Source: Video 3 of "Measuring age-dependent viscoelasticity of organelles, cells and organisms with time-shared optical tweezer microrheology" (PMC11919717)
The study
The authors use one infrared laser, switched rapidly between two trap positions, to oscillate a small probe and measure both the force on it and its displacement. From this they work out how stiff and how viscous the surrounding material is, in protein droplets, living cells and worms.

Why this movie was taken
It is a representative example of the complete measuring routine inside one cell. Embryos were injected with 1 µm microspheres at the one-cell stage; at 4 h post-fertilization their cells were separated and left to settle on a coated dish. The view is a single grey transmitted-light panel with no fluorescence. The small bright dot is the microsphere, the probe held by the trap. No drug or overexpression is mentioned for this cell. The printed clock runs from 00:00 to 04:41, apparently minutes:seconds. The caption gives a 10 µm scale bar, but none is visible in the first and last frames.

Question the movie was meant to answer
Where in the cell can the trapped microsphere be positioned, and how do the cell and its nucleus look during the routine?

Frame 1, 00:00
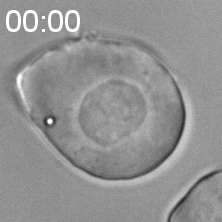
This is a blastula-stage embryonic progenitor, probably zebrafish given the 4 h timing and one-cell injection, now separated from its neighbours. Three mechanically different parts matter here. A thin actomyosin cortex under the plasma membrane sets surface tension and shape. The cytoplasm is a crowded fluid threaded with filaments and membranes. The nucleus is chromatin enclosed by an envelope and, in most animal cells, a supporting lamina, and it is usually stiffer than the cytoplasm. The microsphere, inherited through cleavage divisions after injection, lets the laser push on this material from inside: a mostly elastic surrounding returns the bead's motion in step with the force, while a viscous one makes it lag.

The cell is in interphase, since a smooth, continuous boundary encloses a large, finely mottled nucleus with no condensed chromosomes. The cell is polarised in shape rather than spherical, tapering to a blunt corner on one side, with a rough margin and tiny protrusions along an adjoining edge; uneven cortical tension or adhesion to the dish could explain this. The bead sits in the peripheral cytoplasm, close to the cortex near the tapered end and well clear of the nucleus. A single frame cannot show whether it is already trapped or oscillating.

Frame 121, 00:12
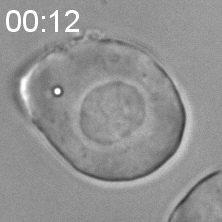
The cytoplasm yields to the microsphere, which crosses several micrometres from near the cortex to a site between the tapered end and the nucleus. The jump falls between 00:02 and 00:04, after which the bead stays put through 00:12. Diffusion of a 1 µm bead through crowded cytoplasm would be far slower and would not stop so cleanly, so the laser trap has almost certainly carried it and now holds it. At this scale the cytoplasm therefore flows or rearranges around the probe; whether it would spring back elastically cannot be judged while the trap holds on. The bead is held steady to within about a hundredth of a micrometre, so no measuring oscillation shows in this stretch.

The nucleus stays in place with an intact boundary, its lower contour slightly rounder. Meanwhile the tapered end gradually blunts and draws in slightly, and the adjoining margin grows more ruffled. This probably reflects local cortical contraction and membrane folding. The cell may be doing this on its own, since the bead touches neither site.

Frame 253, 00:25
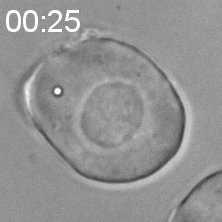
The trap begins to work the cytoplasm from about 00:18: the microsphere swings back and forth by about 0.2 µm, roughly along the nearby cortex, with one visible cycle every 2 s, although a faster drive seen stroboscopically could look the same. The cytoplasm lets it move at this scale, and neither the nucleus nor the cell outline swings with it, so the strain stays local. Without the force record, its stiffness and viscosity cannot be read from the swing.

Meanwhile the cell is drawing in its tapered end. The cortex there recedes steadily, by roughly half a micrometre, and the end flattens. The opposite side of the cell stays put, so this is local retraction rather than drift of the whole cell. It had begun before the oscillation, so the drive did not start it; actomyosin contraction or loosening adhesion could. The adjoining margin keeps its folds, with fine spikes clearest around 00:18 to 00:21, consistent with surplus membrane as the surface retracts.

The nucleus remains intact and becomes slightly rounder, with a more even lower contour and changing mottling. Because the bead is well clear of it, small nuclear movement or a slight focus change is likelier than indentation.

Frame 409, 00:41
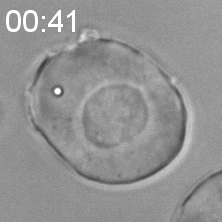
The cell is remodelling the surface at its tapered end, first slowly and then quickly. The end keeps retracting by up to about half a micrometre until 00:35. From 00:38 its upper part is replaced by a short, convex edge that meets the older margin at a notch. Because this edge's contrast reverses, the surface has probably changed slope or height: the end may be rounding up off the dish, or membrane may be starting to bulge from the cortex as a shallow bleb. Isolated zebrafish embryonic cells bleb readily (PMC2994655), but one clear frame cannot decide. A fine, filopodium-like spike near the corner is clear at 00:28 and has shortened or vanished by 00:35. A small knob also appears on the opposite margin, so remodelling is not confined to the probed side.

The trap keeps oscillating the microsphere about the same cytoplasmic site. The slow swing of about 0.2 µm runs until about 00:35; after a pause of some two seconds a quicker one, about one visible cycle per second, begins at 00:37. This looks like a series of driving frequencies, as expected of a microrheology run. The intact nucleus shifts a fraction of a micrometre away and widens slightly without swinging in step, so cytoplasmic rearrangement as the end retracts is likelier than the probe.

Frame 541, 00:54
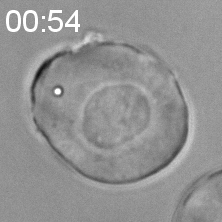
The cell is reshaping at both ends. At the formerly tapered end the convex edge widens steadily along the margin in both directions, replacing the wrinkled surface up to the remaining cluster of folds, while the tip below draws in by a fraction of a micrometre. This edge spreads sideways with almost no outward ballooning, so cortical tension rounding up a loosely attached end and a broad, shallow bleb both remain possible. A faint line just inside the edge fades; it could be cortex left behind or an optical fringe.

On the opposite side, beyond the nucleus, the margin bows outward from about 00:42, by close to a micrometre by 00:54, as a smooth, faint outer contour, and the small knob there disappears into it. Real outward movement within about ten seconds fits membrane lifting off the cortex as a shallow bleb. Between the two sites the margin sinks inward.

The nucleus stays intact but becomes a tilted oval with a flatter underside, probably under cytoplasmic rearrangement or with a slight change of orientation. The trap's quick oscillation of the microsphere runs to about 00:46, followed from 00:48 to 00:53 by a small offset of under a tenth of a micrometre, which may be a still faster drive caught at one phase. The bead stays well clear of the nucleus, so direct contact cannot explain the nuclear change.

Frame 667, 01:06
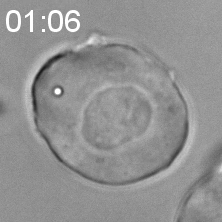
The cell is bringing its formerly tapered end to one smooth contour. The convex edge now runs unbroken down past the old tip, and the margin beside the bead draws in by only a fraction of a micrometre. The edge spreads without ballooning outward, so tension-driven rounding remains plausible, though a shallow bleb is not excluded. The neighbouring folds condense into a smaller tuft, probably surplus membrane being gathered or resorbed, although tilting of the surface could also shrink their outline.

The opposite margin, which had bowed outward, sinks back by about half a micrometre, and a small knob returns there from about 01:00. Quick outward movement, slower return and then a knob of gathered surface fit a shallow bleb being drawn back onto the cortex. The far lower margin flattens into a slight corner by 01:06. None of this lies near the probe.

The nucleus remains intact and interphase-like, but drifts about a quarter of a micrometre further from the microsphere and keeps its flattened underside. The trap still jogs the bead in place, with brief displacements of under a tenth of a micrometre near 00:58, 01:02 and 01:05 that probably belong to the same measuring run. Cytoplasmic rearrangement around the nucleus is the likelier cause of its drift.

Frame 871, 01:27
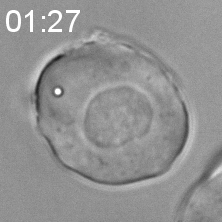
The cell is still pulling in its rounded end. The cortex beside the microsphere recedes steadily by about half a micrometre, bringing the surface closer to a bead that is held still at the same cytoplasmic site once its last small displacements end at about 01:07. The retraction continues without any visible oscillation, and it starts before a drifting particle reaches that margin, so neither needs to have triggered it. Continued cortical contraction or loss of adhesion is the likelier cause.

Along the margin from the tuft past the small knob, the surface now forms two layers, clearest from about 01:20: a thin outer contour over a broken inner line. Membrane may be lifting off the cortex as a broad, shallow bleb, or a thin lamella may be spreading; tilting of the edge could also expose two levels. The margin below the bead indents further, while the far lower corner sharpens.

The nucleus stays intact and shifts slightly away again, its underside becoming rounder. Clearer granules nearby suggest cytoplasmic rearrangement, or a small focus change.

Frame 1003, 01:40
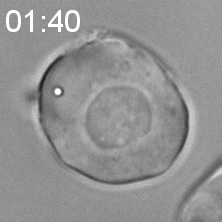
The cell keeps pulling in its rounded end while smoothing the surface next to it. The cortex beside the microsphere recedes by another 0.4 to 0.5 µm, and by about 01:36 the indentation below the bead has straightened out. The opposite margin barely moves, so this is still local retraction, probably from cortical tension taking up slack or further loss of adhesion.

Beyond the tuft, the two surface layers begin to merge. Further along the margin they become almost one contour by 01:40, leaving a separate inner arc only near the tuft. If this was a shallow bleb or thin lamella, it is being drawn back onto the cortex, though a changing edge tilt could look similar.

The trap holds the bead still at the same cytoplasmic site as the surface closes in. The intact nucleus narrows slightly and becomes rounder, its nearer side retreating a little further from the bead. Different granules and a ring-like vesicle come into view, so cytoplasmic rearrangement or a small focus change is likelier than deformation by the probe.

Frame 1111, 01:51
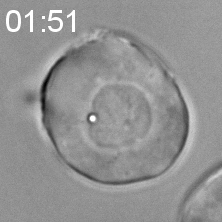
The nucleus is now the structure being probed, and its near side gives way locally. The trap starts moving the bead at about 01:47, carries it several micrometres through the cytoplasm and reaches the nuclear boundary by about 01:49. By 01:51 the bead has slowed and sits in that boundary, whose near side is flattened and pushed in by a fraction of a micrometre while the far side holds its place. This fits local indentation of the envelope and underlying chromatin, probably to measure nuclear stiffness. The slowing could mean that the nucleus resists, or simply that the operator chose this stopping point, and a bead slightly above or below the edge could look embedded. Nothing shows the envelope being pierced.

The cortex at the bead's former site keeps receding, by about half a micrometre, even as the bead leaves, so the retraction does not depend on its presence. Beyond the tuft, two surface layers separate again from about 01:47, so their merging was not lasting; a lifted membrane or thin lamella remains possible.

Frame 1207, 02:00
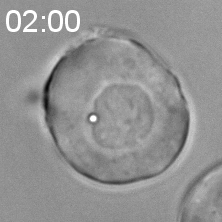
The nucleus shifts as a whole away from the held microsphere rather than being dented further. The trap keeps the bead still at the site it reached by 01:51, with no measuring oscillation in this stretch, while both near and far sides of the nucleus gradually move away by about a third of a micrometre. The bead now sits at the outer edge of the envelope, whose near side stays flattened with only a slight hollow. Contact may be pushing the nucleus, but it drifted this way before contact and the nearby cortex is still drawing in by about half a micrometre, so cytoplasmic rearrangement could carry it.

The two surface layers beyond the tuft close together along the middle of that margin but stay apart near the tuft. Farther round, the margin becomes kinked, probably from uneven cortical tension or membrane attachment.

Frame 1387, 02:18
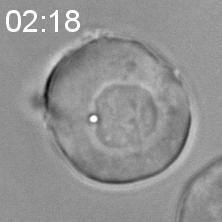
The trap now works the nuclear edge. From about 02:05 the microsphere swings in and out against the envelope by about 0.2 µm, with one visible cycle every 2 s. The nuclear outline on either side shows no matching swing above about a tenth of the bead's, so any strain stays close to the contact.

The trap keeps this swing centred on the same place while both sides of the nucleus move away by another third to half a micrometre, leaving the bead barely touching the envelope. Since the nucleus keeps moving as contact loosens and the nearby cortex has nearly stopped receding, neither bead pressure nor that retraction explains the drift well; cytoplasmic flow is a guess. The flattened near side remains.

Meanwhile the cell rounds up around most of its margin while one patch of surface bulges outward. The far lower corner smooths away, and beyond the tuft the outer surface layer draws back onto a now continuous contour. From about 02:09, on the margin beyond the nucleus, a small bright knob appears; next to it the kinked contour gives way to a smooth, low-contrast edge about half a micrometre farther out, with the old dark line ending inside it. This fits a shallow bleb, with membrane lifting off the cortex under internal pressure, although a tilting edge remains possible.

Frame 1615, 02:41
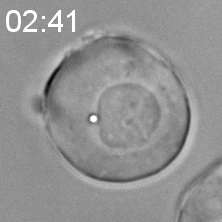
The cell is relaxing one side of its surface into a smooth bulge while the former tapered end folds again. Beyond the nucleus, the small knob fades by about 02:34 and the low-contrast edge becomes a continuous, sharper contour that merges into a smooth arc reaching toward the tuft. Near the tuft, separate surface layers reappear by 02:41. This suggests a shallow bleb broadening along the margin, although changing edge tilt could contribute. Meanwhile the cap over the old tip flattens and folds creep back along its upper part. Smooth expansion followed by wrinkled withdrawal is typical of blebs in other cells, so the cap may have been one too.

The trap continues its measuring run at the nuclear edge: the slow in-and-out swing of the microsphere ends at about 02:21, a quicker one of similar size runs from 02:23 to 02:32, and a small sustained offset follows from 02:35 to 02:40, the same sequence as in the cytoplasm. Meanwhile the nucleus drifts roughly another third of a micrometre away, barely touching the bead if at all, so the later part of the run may sample perinuclear cytoplasm as much as the nucleus. Its near side stays flat over a length far wider than the bead, so local bead indentation alone cannot explain that shape; cytoplasmic forces or slow nuclear recovery are possible.

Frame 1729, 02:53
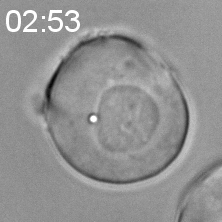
The cell is shifting its smooth, bulging sector along the margin rather than simply rounding up. Around the old tuft, the separate inner layer fades and a single convex contour sharpens from about 02:49. By 02:53 this contour runs back through the recently refolded surface toward the former tip. Farther round, the edge that was smooth at 02:41 becomes faint and uneven, with a notch where it meets the sharper cortex. Local membrane lifting followed by wrinkled withdrawal would explain both changes. In isolated zebrafish embryonic cells, blebs can travel around the circumference as cortex reassembles asymmetrically at the bleb neck ("circus movements", PMC2994655), which this may resemble, though changing edge tilt could contribute.

The nucleus reverses its drift, returning by roughly a fifth of a micrometre toward the microsphere and sinking slightly toward the lower margin. The bead makes its last displacements, about a tenth of a micrometre, by 02:48 and is then held still. The cortex beyond the nucleus draws in by up to about half a micrometre, so cytoplasmic rearrangement could carry the nucleus. Its near side is now less flat despite the renewed closeness, which argues against the bead maintaining that flattening.

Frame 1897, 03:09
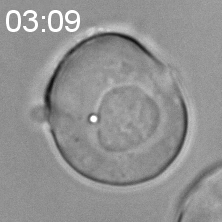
The cell is extending its smooth, bulging sector while the uncertain, folded zone moves on around the margin. Over the stretch that had refolded, the flattened surface fills out by roughly a third to half a micrometre, mostly by 03:01, into one sharp arc running from the former tip past the old tuft. At the other end, this contour advances steadily into the faint, uneven edge, and the notch marking its limit moves several micrometres farther round. Beyond it, previously sharp cortex becomes faint and double. This coordinated progression strengthens the comparison with circus movements: internal pressure probably lifts membrane where its attachment to cortex is weak, and the weak zone travels as cortex rebuilds behind it. Without a membrane or actin marker, edge tilt remains an alternative.

The nucleus stays intact and nearly stationary beside the fixed microsphere, although its upper far side becomes less evenly rounded. Granules in the surrounding cytoplasm rearrange, so the bulge's effect on the nucleus, if any, is small here. The bead makes no visible new dent.

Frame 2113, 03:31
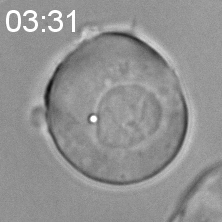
The cell is filling out its bulging sector at the leading end while the surface behind it wrinkles again. Beyond the nucleus, the formerly straight margin bows outward by up to about three-quarters of a micrometre. The faint, double edge ahead of it resolves into a nearly continuous contour, and the notch softens with little further travel. Meanwhile the cortex around the old tuft flattens, and a compact cluster of folds grows there, mainly from 03:24; a thin filopodium-like spike also becomes distinct farther along. Outward filling in front with folding behind still fits a circus movement, the folds probably being surplus membrane gathered as cortex rebuilds, but the stalled notch means continuous travel is not established.

The margin at the old tip also smooths and moves slightly outward. The intact nucleus shifts about a quarter of a micrometre toward the bulging side and widens slightly, while the trap holds the microsphere fixed beside it. No dent forms, so cytoplasmic rearrangement or slight nuclear rotation is likelier than bead pressure; changing granules also permit a small focus shift.

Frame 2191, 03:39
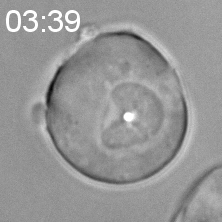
The nucleus is now being deeply indented, its envelope and chromatin folding around the microsphere while the whole organelle barely shifts. At 03:34 the bead and the whole field brighten together within half a second, before the nucleus changes, so the trap laser was probably turned up for the push. The bead nudges the near side by roughly three-quarters of a micrometre around 03:36, making a shallow dent, then from about 03:38 travels about 4 µm by 03:39 to near the nuclear centre, slowing as it goes, as if the nucleus resists more with depth. The far side moves only slightly, leaving a kidney-shaped nucleus with two lobes and a wedge of cytoplasm-like material behind the bead. Such a cleft fits a pushed-in but unbroken envelope, although its boundary cannot be followed at the bead itself. A faint line across the cleft's mouth could be envelope above or below this plane, or perinuclear membrane left behind.

Trap force clearly deforms this nucleus now, but stiffness and elastic recovery cannot be judged from shape alone. Near the tuft, the cortex flattens and wrinkles further and the thin spike disappears, continuing remodelling that began before the push.

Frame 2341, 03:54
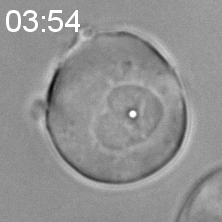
The nucleus first holds the microsphere back and then gives way suddenly. The bead creeps only about a micrometre from 03:39, then at about 03:41 jumps some 5 µm within a second, drawing the far side into a cone close to the opposite cortex. The near-side cleft does not follow: its tip stays several micrometres behind, with chromatin-like texture between. The bead has therefore probably broken away from the cleft into the nucleus. In a sister cell of this study with labelled envelope and chromatin, a pushed bead likewise dents the nucleus, overshoots and settles inside. A pocket of envelope carried along with the bead cannot be excluded.

The bead then loses its glow for about 1.5 s while the field stays bright, and runs about 4 µm back toward the nuclear centre. It has probably slipped out of the trap and is being returned by elastic recoil of the stretched nucleus. It glows again at 03:43, settles near the centre by 03:44, and the extra light ends at 03:46. The far side is round by 03:44. The cleft recovers about half its depth within five seconds, then shrinks slowly to a shallow notch by 03:54, as if a viscous element limits this phase. The pale internal lines near the bead were present before the push, so they are not folds it left.

Near the tuft, the cortex flattens and its contour thins and doubles, suggesting continuing membrane–cortex remodelling.

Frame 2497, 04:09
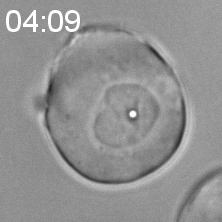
The nucleus is slowly regaining its outline around the held microsphere. The near-side cleft closes from a clear notch to a slight dimple over about 15 seconds. This slow phase runs with the bead still until about 04:07, so it is relaxation of the nucleus or its surroundings rather than the probe pulling it back. The far side also retreats by up to about half a micrometre toward the direction the push came from, so the nucleus slides back relative to the bead as well as changing shape. The pale internal lines fade slightly, through chromatin movement or a small focus change.

From about 04:07 the trap begins to swing the bead across the direction of the earlier push by about 0.2 µm, so the measuring run now takes place within the nuclear outline. The bead is probably in nucleoplasm, given how it left the cleft behind, but a sealed pocket of envelope remains possible.

At the old tuft, the rounded fold opens out by about 04:02 into a thin outer layer along the neighbouring margin, well under a micrometre beyond a persistent inner line. This fits membrane lifting off cortex as a shallow bleb. Meanwhile, the wrinkled zone extends toward the former tip, shortening the smooth contour there.

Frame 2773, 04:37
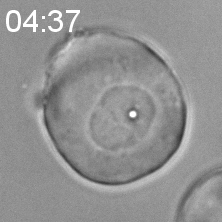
The nucleus completes much of its slow recovery and slides past the microsphere while the trap oscillates it. The bead swings by about 0.2 µm, slowly until about 04:24 and faster from 04:26 to 04:36, the same two opening steps as in the cytoplasm and at the nuclear edge. The nucleus as a whole does not swing with it, so the strain stays local, and the similar swing at all three sites does not by itself reveal stiffness without the force record. The remaining near-side notch stays recognisable until about 04:23, then rounds out to a faint dent by 04:37, while the dark streak beside the bead shortens. Both near and far sides move about half a micrometre back toward where the push came from, so this is translation as well as shape recovery. Stored elastic stress relaxing against viscous resistance in the nucleus and cytoplasm could drive it, though flow toward the newly bulging cortex could contribute. No fresh dent forms around the bead.

Between the old tuft and former tip, the wrinkled margin lifts from about 04:19 into a convex outer layer, eventually about a micrometre farther out, over a persistent inner line. This fits a new shallow bleb where an earlier one had refolded, while the double edge beyond the tuft closes into one contour. Repeated lifting and reattachment supports cyclic blebbing, perhaps a circus movement.

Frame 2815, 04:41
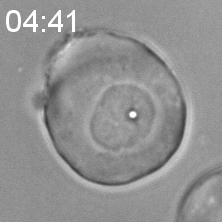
The nucleus finishes rounding out around the trapped microsphere. The faint near-side dent left at 04:37 smooths into an almost continuous curve by 04:41, and the far side barely moves, so this is the tail of slow shape recovery with little further sliding. About a minute after the deep push, the envelope outline is continuous and the chromatin finely mottled, so the deformation left no obvious lasting damage; a small envelope leak would not be visible here. From about 04:38 the bead holds a small offset of a few hundredths of a micrometre, resembling the step that followed the quicker oscillation at the two earlier sites, so the recording probably stops during this third run. The bead is most likely in nucleoplasm, though a sealed pocket is not excluded.

The lifted layer between the old tuft and former tip persists over its inner line without ballooning further, suggesting the probable bleb has paused. Just beyond the tuft, the margin dips slightly inward, probably from cortical contraction. At the end of the recording the cell is intact, having been probed in cytoplasm, at the nuclear edge and apparently within the nucleus, with its surface still active.

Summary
This embryonic cell combines a contractile actomyosin cortex, crowded cytoplasm and an interphase nucleus; the trapped microsphere tests the interior while the surface reshapes itself. The trap carries the bead through the cytoplasm by 00:04 and keeps it there until about 01:47, oscillating it by about 0.2 µm from 00:18 in a series of steps that ends by about 01:07. Meanwhile the tapered end draws in and rounds, probably by cortical contraction or lost adhesion. By 01:49 the bead reaches the nuclear edge and slightly indents it; there it oscillates in and out against the envelope from 02:05 and is still from about 02:48, while the nucleus drifts away and partly returns. Smooth bulges and folds replace one another along the margin, first at 00:42 and repeatedly from about 02:09, resembling shallow blebs. At 03:34 the light rises, probably stronger trapping, and from 03:36 the bead cleaves the near side of the nucleus. At 03:41 it jumps about 5 µm, leaves the cleft behind and stretches the far side into a cone, then runs back to near the nuclear centre by 03:44, apparently by recoil. The cleft recovers about half its depth in seconds and the rest over the next minute. A third oscillation run starts within the nucleus at 04:07. The cell is intact at the end, with its cortex still active.

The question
The movie answers most of this. The microsphere can be placed and oscillated in peripheral cytoplasm (00:25), at the nuclear edge (02:18) and within the nuclear outline (04:37). It is probably in nucleoplasm at the end, because it left the cleft behind and stretched the far side, and because a sister cell with labelled envelope and chromatin shows the same sequence ending with the bead inside; a sealed envelope pocket is not excluded. The cell goes from tapered to nearly round with a blebbing margin. The nucleus is slightly indented at contact, strongly deformed at 03:39–03:41, and by 04:41 has a nearly continuous, rounded outline and fine mottling. The swing is similar at all three sites, but without the force record stiffness and viscosity cannot be read from it, and the visible periods of about 2 s and 1 s could be stroboscopic.

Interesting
First, the nucleus recovers at two speeds: the far side rounds up within about three seconds and the near-side cleft loses half its depth in about five, then the rest takes about a minute. A fast elastic response followed by slow creep is known in other nuclei, where lamins and condensed chromatin set the stiffness and lamin A mostly sets the viscosity (PMC7175345); whether that division holds in blastula nuclei is open. The bead probably slipped from the trap during the fast phase, since it lost its glow while the field stayed bright, so recoil is the likeliest cause. Repeated pushes after changing lamins or chromatin compaction, with an envelope marker, would test it.

Second, the nucleus survives entry of a bead with no visible rupture. The jump suggests that the envelope opened and resealed or pinched off around the bead. In another cell of this study, soluble nuclear GFP stayed in the nucleus after insertion, which argues against a large leak. Confocal stacks of a labelled envelope in this geometry would show whether a membrane coat remains on the bead.

Third, smooth bulging and refolding shift partway around the margin, as in the circus movements of isolated zebrafish embryonic cells, where blebs travel as cortex reassembles at their neck (PMC2994655). It is moderately likely that this is the same process; edge tilt remains possible. Membrane and actin markers, with myosin inhibition and untrapped controls, would test the mechanism and any laser effect.

